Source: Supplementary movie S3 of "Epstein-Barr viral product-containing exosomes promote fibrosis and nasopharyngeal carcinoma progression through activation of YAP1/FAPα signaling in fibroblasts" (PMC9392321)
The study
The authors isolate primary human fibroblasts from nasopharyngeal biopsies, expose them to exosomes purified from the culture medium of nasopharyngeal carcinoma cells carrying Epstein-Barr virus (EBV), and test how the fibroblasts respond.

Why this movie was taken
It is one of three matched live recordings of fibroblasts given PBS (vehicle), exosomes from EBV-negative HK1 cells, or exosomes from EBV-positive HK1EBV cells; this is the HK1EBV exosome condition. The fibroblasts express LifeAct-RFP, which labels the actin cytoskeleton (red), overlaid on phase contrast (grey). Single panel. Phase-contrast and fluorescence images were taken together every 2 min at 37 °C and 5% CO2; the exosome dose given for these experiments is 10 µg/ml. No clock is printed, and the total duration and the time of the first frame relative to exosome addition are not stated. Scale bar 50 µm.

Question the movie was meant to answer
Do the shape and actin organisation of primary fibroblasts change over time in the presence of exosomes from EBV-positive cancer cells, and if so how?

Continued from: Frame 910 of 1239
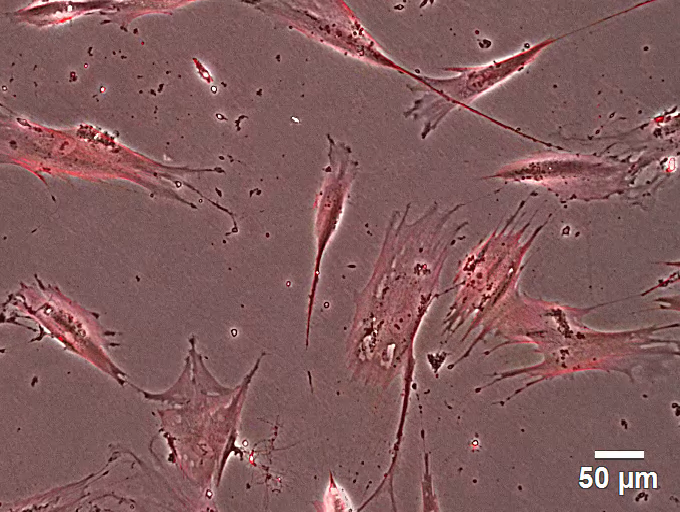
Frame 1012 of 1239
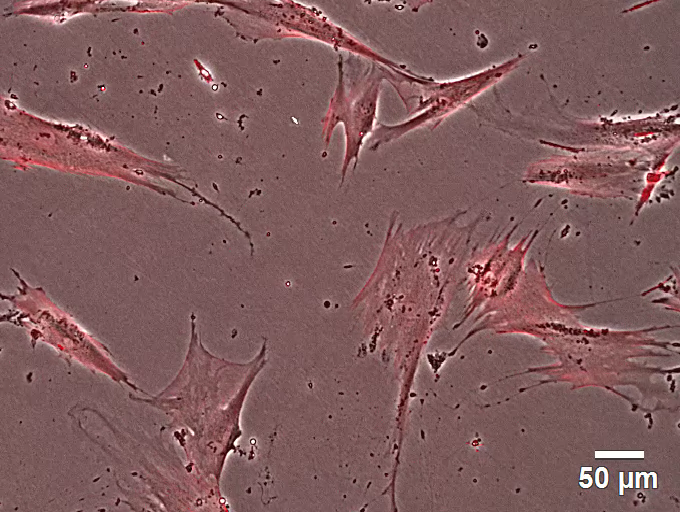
The upper daughter cell releases its anchored tail and then migrates on a broader front, over about 3.4 h if each movie frame is one acquisition. Within about 24 min the tail tip recoils roughly 80 µm into a LifeAct-rich knob, far outpacing the body, so the adhesions that held it have probably failed under actomyosin tension. The cell shortens as its front widens into several prongs, and it ends multipolar, touching the fibroblasts above.

Those two cells reorganise similarly. The top cell's long crossing strand parts within about 40 min, and its recoiled end respreads as lamella along its neighbour. That neighbour loses its far arm, leaving a fragment, while its fan narrows into a process reaching toward the daughter.

At the right edge a pale process turns within about 12 min into a narrow, LifeAct-bright arm that continues toward the upper right-edge cell; contraction probably bundles its actin. The refractile body beside it has been there since the start. The broad lower cell loses its lower-left lamella, and the upper-left cell draws its branches into one beaded tail. Multipolar and tapered forms still coexist, so exosome dependence remains untested here.

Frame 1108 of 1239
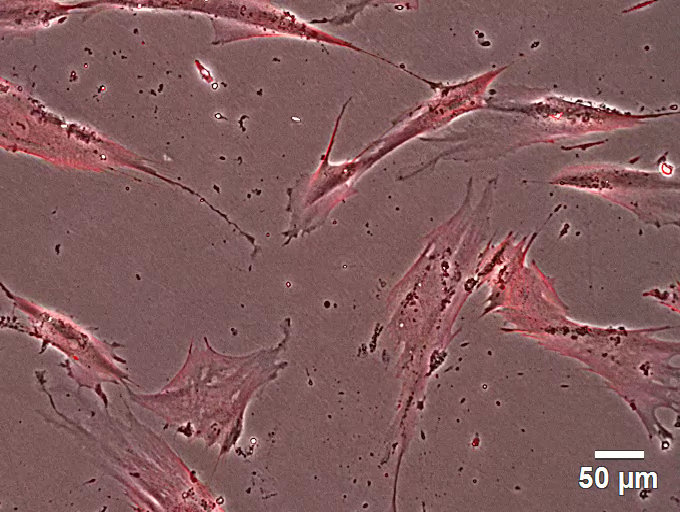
The fibroblasts align on neighbours and polarise further over about 3.2 h, if each movie frame is one acquisition. The upper daughter cell draws its prongs into a spindle alongside its neighbour, then frees its upper end between about 2.1 and 2.7 h. The pair ends as one overlapping elongated profile with a spread lower fan and a LifeAct-rich side spike, probably a retracting tail. Contact guidance along the neighbour could explain this, though overlap hides the boundary.

The upper right-edge cell advances a broad, LifeAct-poor lamella as its rear tapers into a tail, whereas the cell below spreads the opposite way, its strand toward the central broad cell breaking. The LifeAct-bright arm beside them recoils within about 18 min into a knob on the upper right-edge cell's margin, and the knob disperses into that cell over the next hour or so. It therefore behaved as a contracting process, most likely of that cell; the early mitosis I left open is not supported, and the refractile body it passed stays as before.

The ribbed right-hand cell loses its lower-left fingers, and the star-shaped cell peels from the cell below. Elongated and broad forms still coexist; exosome dependence remains untested here.

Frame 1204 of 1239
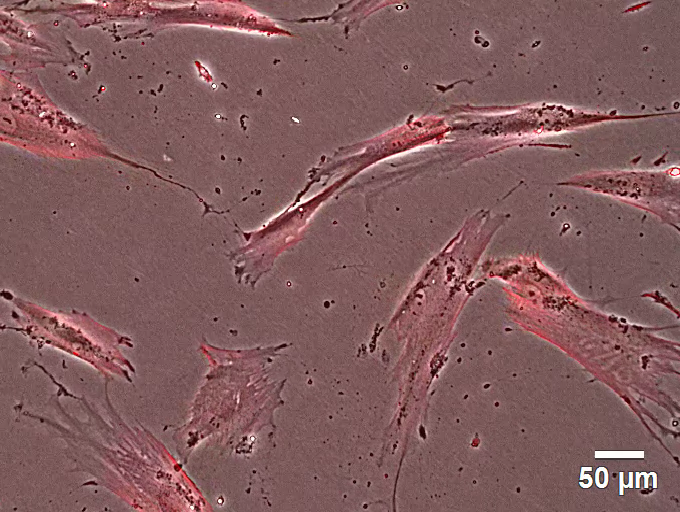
The fibroblasts continue to polarise by releasing rears and contacts over about 3.2 h, if each movie frame is one acquisition. The top cell's strand to the elongated pair parts within about 32 min, leaving a fragment at its old anchorage; its LifeAct-rich taper then follows the departing body, consistent with rear release.

The pair's upper point contracts into a blunt, LifeAct-rich end while its lower fan advances roughly 60 µm. The side spike shortens and disappears, supporting a retracting tail. A slit then opens along the profile, fitting two overlapping cells beginning to slide apart, although the boundary is still partly hidden.

The star-shaped cell loses its upper-right arm, and its left arm then recoils within about 32 min. It ends compact and polygonal rather than elongated. The broad lower cell narrows toward one trailing strand, while the overlapping right-hand cells fill their concave lower side with lamella, leaving a long LifeAct-lined border. Elongated forms are now prominent, but exosome dependence remains untested here.

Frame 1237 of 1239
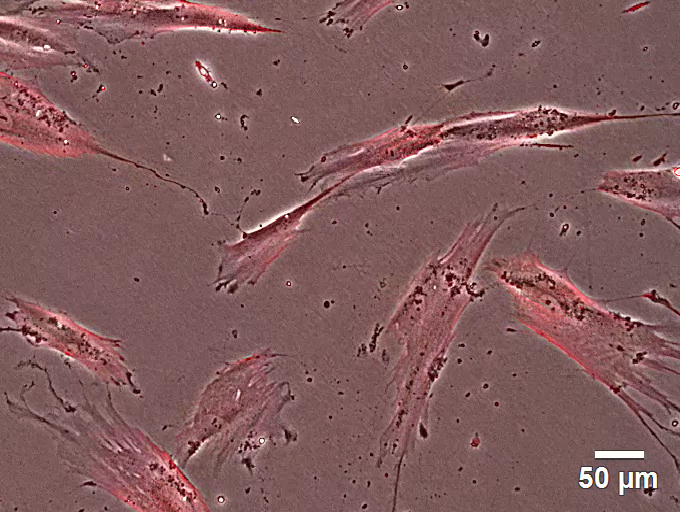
Over about 1.1 h, if each movie frame is one acquisition, the fibroblasts continue to couple slow advance to abrupt loss of old anchorages. The polygonal, formerly star-shaped cell holds its upper corner until the last 12 min or so, when the corner recoils and its straight upper border becomes rounded. Sudden failure of an adhesion under stored actomyosin tension would explain this.

The elongated pair's lower fan advances roughly 20–25 µm while the slits along the profile widen, supporting cells sliding past each other. The right-edge cell's taper withdraws about 40 µm, faster toward the end, leaving fine strands that suggest rear release. The broad lower cell meanwhile loses its upper strand and extends a curved process from that end, so protrusion resumes there.

After about 41 h, elongated, tapered cells are prominent beside some broad ones, with LifeAct-rich bundles and borders in both. Shape and actin therefore remodel throughout, but attributing the elongation to EBV-positive exosomes needs the PBS and HK1 recordings.

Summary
These fibroblasts crawl by spreading thin lamellae, gripping the substrate and pulling with actomyosin until old adhesions or contacts fail. Times assume one movie frame per 2 min acquisition. Most cells begin broad or polygonal, with stress fibres and LifeAct-lined concave borders; one rounded cell lying on a neighbour spreads at about 2.5 h and crawls off. Over the first 9 h cells pull apart, trading wide edges for processes and tails, though new lamellae keep forming. At about 9–12 h the central cluster separates; one cell recoils, then respreads, and recoils again at about 18–19 h, so collapse is reversible. By about 20 h a nearby cell is a narrow spindle with a LifeAct-rich rear cord. It rounds at about 22–23 h and divides at about 24 h, and its daughters spread, elongate and move oppositely until their link parts at about 29 h. From 30 to 41 h, cells align along neighbours, release tails abruptly and advance broad fronts. Bright LifeAct bundles form in tails and along concave borders, probably where tension is high, while advancing lamellae stay LifeAct-poor.

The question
The movie answers partly. Shape and actin organisation clearly change: frame 1 shows mostly broad cells with fibre arrays, frames 598 and 850 show spindles and LifeAct-rich tails, and frame 1237 shows many elongated or tapered cells. The shift is neither steady nor universal, because multipolar and broad cells persist and frame 271 includes renewed spreading. Cells also enter and leave view, so this is partly a change in which cells are seen. I cannot claim a rise in total LifeAct, since expression and thickness affect brightness. Nor can the elongation be assigned to EBV-positive exosomes. The PBS and HK1 recordings also begin with many compact or rounded cells and later show tapered spindles and long tails, so elongation over a day occurs without EBV-positive exosomes. An effect on its degree or rate remains possible, but each condition is one small field, the cells start less spread in the controls, and exosome addition is untimed.

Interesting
First, the dividing spindle's axis reappears in its daughters, which stay linked for about 5 h after furrowing (frames 598, 850, 910). Retraction fibres may preserve polarity, as in other cells (PMC7614879), and traction may finish separation. The sequence is clear but is one division; laser-cutting the fibres, inhibiting myosin after furrowing and marking the midbody would test it.

Second, dark particles accumulate on the substrate and cluster on cells: those lying off cells rise about fourfold by frame 271, from about 60 to 230, then level off. The PBS field also gains them, to about 70–105, and the HK1 field reaches about 55–90, so exosomes are not required, although the load here is some two to three times higher. They could be precipitate, debris from retracting cells or aggregated vesicles, collected by retrograde flow or engulfed; individual exosomes are too small to see. Cell-free wells, labelled exosomes and electron microscopy would help.

Third, a LifeAct-positive fragment near the upper-left cells is the tip of an arm left by the once-rounded cell. The arm drains to a strand by frame 352, the strand disappears between frames 466 and 502, and the fragment then stays almost in place to frame 1237, about 25 h, while its bright area shrinks. It may be a sealed piece of cytoplasm still holding filamentous actin, but its integrity is uncertain. Membrane and viability dyes could tell.

